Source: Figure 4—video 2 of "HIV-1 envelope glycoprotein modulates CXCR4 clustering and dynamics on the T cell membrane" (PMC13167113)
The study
The authors use single-particle tracking in TIRF microscopy to follow CXCR4 molecules at the surface of living human T cells exposed to HIV-1 envelope protein (Env), virus-like particles (VLPs) or the chemokine CXCL12.

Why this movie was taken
It is the condition with VLPs lacking Env, a control for VLPs carrying X4-tropic Env. The cell is a Jurkat T cell with endogenous CD4 but no endogenous CXCR4, transiently transfected with CXCR4 R334X, a WHIM-syndrome mutant lacking the last 19 C-terminal amino acids, tagged with AcGFP (green). Each spot is a receptor particle; its brightness reports how many receptors it holds. Coverslips were coated with fibronectin plus VLPs; the caption also says "steady state (FN)", apparently wording carried over from the untreated movie. Single panel, 37 °C, evanescent field depth 90 nm, about 10 frames per second (100 ms/frame). Scale bar 3 µm. No clock is printed.

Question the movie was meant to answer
How do the mutant receptor particles move, and how bright are they, in a cell exposed to VLPs without Env?

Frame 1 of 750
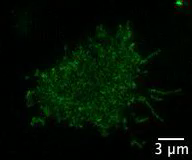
This Jurkat T cell has settled on fibronectin, presumably gripping it through integrins, and its basal membrane carries CXCR4 R334X-AcGFP. CXCR4 is a seven-helix receptor that normally binds CXCL12 and signals through Gi for migration. Its C-terminal tail is phosphorylated and recruits β-arrestin, which shuts off signalling and drives internalization. R334X lacks the last 19 residues of that tail, and in other work this mutant desensitizes poorly and does not form the larger nanoclusters that CXCL12 induces in normal CXCR4. X4-tropic Env binds CD4 first and then CXCR4. The VLPs here lack Env, so they should leave both untouched and show how the mutant behaves in the presence of particles alone.

The cell is already well spread, about 12 µm across, with thin processes up to roughly 4 µm long on one flank, either filopodia or retraction fibres. Receptor fills the adherent membrane as a dense, fine speckle and also lines the processes, with no dominant large cluster. Seemingly detached patches at the edge are probably membrane joined to the cell by parts lying above the 90-nm field. Particles are too crowded here to count receptors per spot, and one frame cannot show their mobility.

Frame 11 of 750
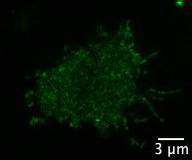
The mutant receptors are probably diffusing sideways within the membrane while the cell itself holds still. In this one second the fine speckle across the adherent surface is largely redrawn, yet the cell's outline and long processes barely shift. In other work on resting T cells, mobile CXCR4 particles diffuse at about 0.02 µm² per second (PMC11383527, PMC9315926), enough to move a particle roughly 0.3 µm in this time. That is comparable to the spacing here, so neighbours would swap places and spots could not be matched by eye. About half of the fine pattern is already lost between images 0.2 s apart, faster than such diffusion alone predicts, so noise accounts for much of the earliest reshuffling.

A brighter patch near the lower margin recurs at about the same place, perhaps slower receptors or a membrane fold, but no large cluster builds up. The basal membrane looks slightly dimmer overall. AcGFP bleaching is the likeliest reason, since receptor internalization normally takes minutes. The processes stay anchored, with only slight sway at one tip, so they are not visibly growing or retracting.

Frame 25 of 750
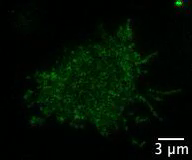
The cell's edge is restless on a sub-second scale while its anchored processes hold, so the membrane at the margin is probably rising and settling against the coverslip. A small projection on the upper margin fades within about half a second and stays faint. Lifting by roughly 100 nm would cut its AcGFP signal about threefold in this 90-nm field, so lifting explains the loss more easily than bleaching, which would dim its neighbours equally. Rapid retraction is also possible. The lobe on the lower margin becomes slightly better defined, perhaps through closer contact.

Mutant receptors across the basal membrane keep reshuffling, as expected for continued diffusion. The bright lower-margin patch noted earlier has dispersed, and other patches appear briefly elsewhere, so it was not a stable cluster; passing crowding or membrane height probably produced it. With no Env on the VLPs, nothing visible here suggests receptors being gathered into lasting large assemblies.

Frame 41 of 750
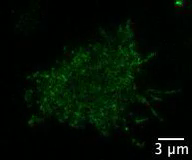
The mutant receptors keep mixing across the basal membrane without settling into lasting assemblies. A bright spot in the interior appears partway through this 1.6 s and is gone within about 0.3 s, too brief to be a stable cluster. It could be a receptor particle passing out of focus, a few particles overlapping by chance, or noise. The central membrane ends slightly dimmer than the periphery, perhaps because it sits a little higher above the glass, though compression makes so small a difference uncertain.

The cell remains anchored, and its long processes keep their positions. A short stub on their flank fades, while a short process nearer the lower margin becomes sharper and straighter, probably by lying closer to the coverslip. Beside it, one compact spot stays in place through the last half second. Its location at the edge suggests the tip of a small process or a pinned bit of membrane, but a slow receptor particle is also possible.

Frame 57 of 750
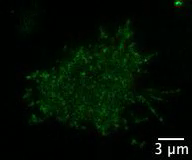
The mutant receptors still mix over most of the basal membrane, but one bright particle now behaves differently. It sits in the interior at nearly the same place for about 0.8 s, brightest midway, while the speckle around it is redrawn. Free diffusion at the rate cited earlier would carry a particle about 0.3 µm in that time, so this one is probably slow or confined, perhaps by the cortical actin meshwork. A receptor-bearing vesicle just beneath the membrane, or a small membrane fold, would look similar. One such spot is no evidence of VLP-driven clustering.

The small projection on the upper margin, which had faded, is clear again. Bleaching could not reverse this way, so its return supports the membrane lifting and settling, though regrowth is possible. Meanwhile the short process near the lower margin and the compact spot beside it dim, consistent with lifting there. The longer processes stay anchored.

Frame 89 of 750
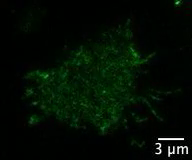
The mutant receptors seem to stay mobile across most of the basal membrane, while the brightest persistent signal lies at the cell's edge. At the shoulder where a short process leaves the upper flank, receptor signal brightens within half a second, dips, then returns as a streak about 1 µm long. The patch on the opposite lobe stays bright throughout these 3.2 s. A ruffle or fold stacking membrane within the evanescent field, or closer contact with the glass, would explain such elongated, fluctuating signal. Locally slowed receptors remain possible, but Env cannot be gathering them because these VLPs carry none.

The slow interior particle described earlier is gone within 0.5 s, so it was not a lasting assembly. Other bright spots appear elsewhere; two seen 1.1 s apart lie about 0.8 µm from each other, too uncertain to link as one receptor particle.

The small upper-margin projection fades again, and the whole upper corner beside it loses about 15% of its signal relative to the rest of the cell, so a broad stretch of this margin is probably lifting. The longer processes remain anchored, though the short one near the lower margin now curves, suggesting it is flexible.

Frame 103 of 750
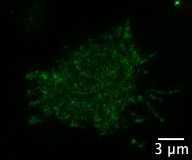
The mutant receptors keep exchanging places over this 1.4 s, and none of the bright patches that form away from the edge lasts. The bright interior spot of the last note stretches, weakens and is lost within about 0.7 s, all within roughly 0.3 µm. That would fit a briefly confined receptor particle or a few overlapping ones, although crowding prevents certain identification. Near the persistently bright lobe, a patch appears late, and 0.2 s later the brightest signal lies about 1 µm away. Receptors diffusing at the rate cited earlier could not cover that distance, so these are probably separate fluctuations in receptor crowding or membrane height.

The upper corner regains all the signal it had just lost, which bleaching could not do, so that loss was probably membrane lifting off and settling back. At the upper shoulder, the streak fades, returns and finally becomes diffuse, which supports a shifting ruffle or contact rather than a stable receptor assembly. The opposite lobe keeps its compact patch, so membrane folding or locally slow receptors remain possible there. The long processes stay anchored, and no general clustering accompanies exposure to Env-free VLPs.

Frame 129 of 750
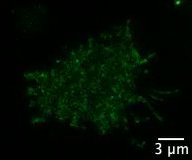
The mutant receptors are still exchanging places across the basal membrane, while membrane contact probably changes most at the cell's margins. Over these 2.6 s the upper corner again gives up about an eighth of its AcGFP signal relative to the rest of the cell, mostly in the second half, and the membrane joining it to the cell body dims by about a tenth, so a dark gap begins to show between them. The corner's tip keeps its position, so partial lifting out of the evanescent field fits better than retraction. Receptors diffusing out are unlikely to thin an area micrometres wide this quickly.

The streak at the upper shoulder weakens but repeatedly rebuilds in the same place, which points to a persistent ruffle or contact site there, although locally slowed receptors are still possible. The uppermost long process changes from beaded to smoothly bowed with its tip nearly fixed, suggesting a flexible, anchored process whose receptors redistribute or vary in height.

Two compact spots appear near the upper margin only at the end, too late to judge whether they are lasting receptor particles. No general clustering is visible.

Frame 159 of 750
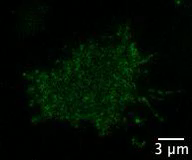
The mutant receptors keep mixing across the basal membrane over these 3 s, and the more durable signals still belong to the cell's margins and processes. Of the two compact spots that had just appeared near the upper margin, the inner is lost within 0.5 s, so it was transient. The outer recurs, dimly, at almost the same place, which suggests a pinned bit of edge membrane or a slow receptor particle. Streaks and patches in the interior last no longer than about half a second.

The compact spot off the lower flank strengthens during the second half while the short process beside it fades. A membrane tip in closer contact with the glass would explain this, but local receptor accumulation is not excluded. The upper corner regains a clear spike midway, then its tip dims again, supporting reversible lifting. The uppermost process straightens early and its tip reaches roughly 0.3 µm farther, so unbending may account for the gain without growth.

No general clustering accompanies the Env-free VLPs.

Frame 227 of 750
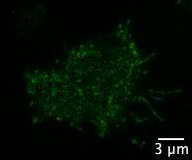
The mutant receptors still form no large, lasting assemblies over these 6.8 s, but the labelled pool they come from is thinning. The central basal membrane dims by about 6%, as bleaching of AcGFP would produce, while spots remain about as numerous as before. The margins stay relatively bright. The interior also dims faster than the edge in an untreated cell with the same mutant, so VLPs are not needed; unbleached receptors diffusing in from membrane outside the evanescent field would favour the edge. Slight central lifting may add to this, and internalization is a weaker explanation on this timescale.

The membrane joining the upper corner to the cell body loses about a quarter of its signal, leaving the corner beyond a dark gap. Lifting fits, since the corner keeps its place and signal. The upper margin farther along brightens in the last 2-3 s, finally as a band about 3 µm long, suggesting a ruffle or renewed contact, though receptor crowding is possible.

One compact spot just beyond the upper margin stays within roughly 0.2 µm throughout, whereas free diffusion at the rate cited earlier would carry a receptor nearly 1 µm. It is therefore probably pinned membrane or an immobile receptor particle. The bright spot off the lower flank gives way to a short, changing streak, which favours a small process. The long processes remain anchored.

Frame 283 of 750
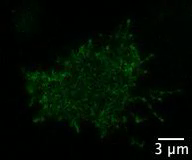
The Jurkat cell keeps shifting its edge contacts over these 5.6 s while the mutant receptors reshuffle without building lasting large assemblies. The upper-margin band disperses within 0.9 s, so it was a passing ruffle or contact. At the upper shoulder, the streak fades midway and rebuilds. It then gives way within the final 0.9 s to a patch about 2 µm deeper in the cell, too far for the receptors themselves to have diffused, which favours shifting membrane height or folding.

On the lower margin, a projection about 1 µm long emerges and persists. Actin-driven protrusion would explain it, as would an existing process settling onto the glass. The curved long process becomes beaded while its tip stays fixed, so its receptors or its height are uneven along its length.

Beyond the upper corner, a bright body blurs and sharpens for about 4 s within roughly 1 µm, vanishes, and flashes again in the same area 0.8 s later. Free diffusion would carry a small particle away in that time, so it is probably a fluorescent vesicle or cell fragment loosely held there and bobbing in and out of the evanescent field, not a receptor cluster in this membrane.

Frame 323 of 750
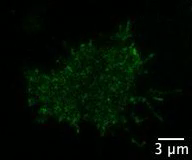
The mutant receptors keep reshuffling across the basal membrane over these 4 s, while the steadiest bright signal returns to the cell's upper shoulder. Signal there rebuilds about 2 s before the end and stays within roughly 0.4 µm, changing from a patch to a streak and finally a compact spot. Repeated rebuilding at one place favours a recurrent ruffle or contact site, although slowed receptors could add to it. The lobe on the opposite flank loses about 15% of its signal relative to the whole cell, so its outer membrane is probably lifting. The sharp spot in the interior appears only at the end, so its lifetime is unknown.

The upper corner now shows separate spikes, present within the first second or so, so actin-supported processes were probably already there and settled closer to the glass. One short process on the flank changes from beads to a smooth streak without clear lengthening, as receptors spreading along it or a change in its height would produce. The lower-margin projection persists.

The bright body beyond the upper corner flares again for about 1 s at its former place, supporting loosely held material that bobs near the glass rather than debris drifting past.

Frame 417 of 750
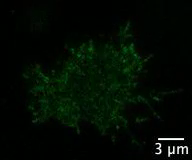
The cell keeps adjusting how closely its margin meets the glass, while the mutant receptors still form no lasting large assemblies. At the upper shoulder the compact bright spot spreads into diffuse signal within about 1.6 s. A bright patch later flares roughly 2.5 µm deeper in the cell, fades over about a second, and flares again for under half a second, 2.2 s after its first peak, within about 0.1 µm of the same place. An earlier interval ended with a patch nearby, so this site probably ruffles or dips toward the glass repeatedly; a vesicle docking there or locally held receptors would also recur in place. The opposite lobe flashes at one spot during the first flare and loses it within about 0.2 s.

That lobe dims a further 15% relative to the cell while bright membrane lines its neck, leaving a deeper notch beside the cell body, as continued lifting of its outer part would produce.

The sharp interior spot is absent by 1.6 s, so it was not a lasting cluster. The central membrane ends dimmer than the upper margins, as continued bleaching plus slight lifting would produce. The long processes stay anchored but weaken. The fluorescent body beyond the upper corner returns briefly to its former area, again suggesting tethered or confined material.

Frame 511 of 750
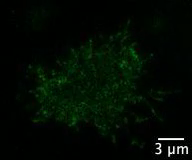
The cell is bringing more membrane onto the glass between its upper margin and upper corner, while the mutant receptors keep mixing without gathering into lasting large assemblies. The gap that separated the corner's spikes from the cell body starts to fill within about 2 s, and by the end dim receptor signal runs along most of that edge. Settling of membrane that had lifted is the simplest reading, since this connection dimmed and the corner recovered earlier, but actin-driven spreading between the spikes is also possible.

Elsewhere contact weakens: the bright patches on the upper margin disperse, and the lower-margin projection that had persisted fades over the first 5 s, through retraction or lifting. At the upper shoulder the signal strengthens, weakens, breaks into spots and becomes a streak again, further supporting a recurrent ruffle or contact site. The long processes stay anchored, although the uppermost is now faint toward its tip, which bleaching or a change in height would explain.

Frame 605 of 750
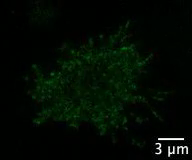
The Jurkat cell keeps bringing membrane onto the glass beside its upper corner, while the mutant receptors keep mixing without building lasting assemblies. Signal in the former gap goes on rising until about 58.5 s, nearly level with the cell average, then drops by about a quarter but ends slightly above where it began. It resolves into a row of separate short processes rather than an even sheet, so actin-supported processes extending or settling onto the glass both remain possible; the late drop fits partial lifting.

Just inside the upper margin, the membrane shows a hollow 2-3 µm wide, 15-20% dimmer, midway through these 9.4 s. It refills within about 3 s, too fast for diffusion and impossible for bleaching, so the membrane probably rose and settled.

At the upper shoulder, the streak holds for about 5 s, disperses, then reappears lying along the margin, consistent with a shifting ruffle. The short process beside it, first marked mainly by its tip, becomes a beaded line with that tip fixed, so it probably settled onto the glass rather than grew. A small process also appears farther along the upper margin and is present again at the end; protrusion or settling could produce it.

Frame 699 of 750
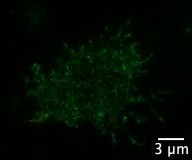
The Jurkat cell is still lifting and resettling its margins, and the mutant receptors still show no lasting large assemblies. At the upper shoulder, the marginal streak shrinks within about 1.6 s and disperses. A patch rebuilds there about a second before the end and fades as a compact spot sharpens nearly 2 µm deeper. Some deep signal was already present beside the patch, so these are probably two separate folds or contacts rather than receptors travelling between them. Just inside that margin, the membrane again darkens and refills within about 1.5 s, as transient lifting would produce.

The notch between the opposite lobe and the upper margin gains signal to about 67 s, then loses over 40% of it within 0.4 s. Membrane peeling off the glass explains this better than bleaching or diffusion.

The lower lobe on that flank brightens by about 40% in the first 3 s, largely keeps the gain, then ends as a streak reaching nearly 1 µm farther out. Protrusion is possible, but so is settling of membrane already there. The compact spot off the lower flank strengthens, weakens and strengthens again, staying within about 0.3 µm for 8 s, which suggests a pinned membrane tip.

The long processes stay anchored. The basal signal hardly dims, so most bleaching came earlier.

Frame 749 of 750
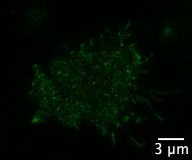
The Jurkat cell ends the movie still anchored and still adjusting its contact with the glass, and the mutant receptors remain finely dispersed. On the flank opposite the long processes, membrane fills the recess it had just left, most clearly from about 2.5 s, and keeps about 1.5 µm of new footprint. Lifted membrane settling onto the glass would explain this, although actin-driven spreading could act as fast. A dark cleft then sharpens beside it, probably membrane lifting off.

The lower lobe's outer streak is lost within 0.8 s, and its tip ends as a compact bright point, favouring changing contact over sustained protrusion. Inside the upper shoulder, the deep spot vanishes equally fast, but one flares again about 3.6 s into the interval at the very place that flared twice near 40 s, and remains dimly to the end. Return to the same place after half a minute suggests a fixed contact site, fold or docking site rather than a travelling receptor cluster. A marginal patch returns only in the last 0.8 s.

Across 75 s, no large receptor assembly formed and lasted. That fits a mutant left unengaged by Env-free VLPs, but one cell cannot prove it, and small changes in receptors per particle or in diffusion need single-particle tracking.

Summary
CXCR4 normally transmits CXCL12 signals through Gi, and its C-terminal tail recruits β-arrestin to end signalling. R334X lacks the last 19 residues of that tail and, in other work, does not form nanoclusters with CXCL12 (PMC11257845). VLPs without Env should engage neither CD4 nor this receptor. In this Jurkat cell, mutant receptors covered the adherent membrane as fine, crowded speckle. The speckle was largely redrawn within the first second while the outline held, consistent with lateral diffusion plus noise. Bright interior spots were mostly brief; one held its place for about 0.8 s before 5.6 s, then vanished within 0.5 s.

The central basal signal fell by about a quarter by 23 s and about 40% by 75 s, the edge by about 30%, most likely through AcGFP bleaching. The interior also dimmed faster than the edge in an untreated mutant cell, so VLPs need not be the cause. The long processes stayed anchored throughout. The margins repeatedly lost and regained signal: the upper corner dimmed by 9 s, recovered by 10 s and dimmed again by 13 s. Its connection to the cell body darkened to a gap by 23 s, then partly refilled from about 42 s with dim membrane and short processes. Membrane lifting and settling explains most of this, with protrusion possible. No large receptor assembly formed and lasted.

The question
The movie answers this partly. Most mutant receptors appear mobile: the speckle reshuffles between frames 1 and 11 without matching cell movement. Its loss between 0.2 and 1 s fits the roughly 0.02 µm²/s published for resting CXCR4 (PMC11383527). A few spots are briefly confined (frames 41–57), and some at the edge stay put for seconds (frames 159–227), but these may be membrane tips. Receptor brightness remains mostly fine and dim, with no lasting large assemblies in frames 1–749. Brighter patches are transient, or recur where membrane height or folding could explain them. In the companion movies, the untreated mutant cell loses its fine pattern about as fast, whereas the cell on Env-bearing VLPs keeps about twice as much after 10 s; with one cell each, of different shape and brightness, this is only suggestive. Crowding and bleaching prevent counting receptors per particle or measuring diffusion by eye. Showing that Env-free VLPs have no effect requires tracking many cells against untreated and Env-bearing VLP conditions.

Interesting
1. Two sites flare repeatedly: the margin of the upper shoulder (frames 89, 159, 323, 749) and a spot about 2 µm inside it (frames 385, 407, 737, with a neighbouring patch at 283). They could be recurrent ruffles, contact sites or, for the inner one, a docking vesicle. I am fairly sure they recur, but less sure of the cause. A membrane dye, F-actin label and multi-angle TIRF would separate folding from receptor enrichment.

2. The long processes keep nearly fixed tips for 75 s while receptor signal along them switches between beaded and smooth. They may be adhesive retraction fibres or filopodia whose height or receptor distribution varies. Anchoring is clear; identity is not. Integrin and actin labels, interference reflection microscopy and photobleaching of AcGFP along a process would test this.

3. Outside the cell, one bright body near the upper corner repeatedly appears, blurs, sharpens and vanishes within a patch about 2 µm wide (frames 217–301, 405, 429), and then reappears closer to the cell's flank. It is probably loosely held and bobbing in the evanescent field, but whether it is a receptor-bearing vesicle, a cell fragment or unrelated material is unknown. Another lies farther out from the start and fades by about 24 s. Imaging untransfected cells and VLP-free coverslips, then isolating vesicles and testing for CXCR4-AcGFP and membrane markers, would discriminate.

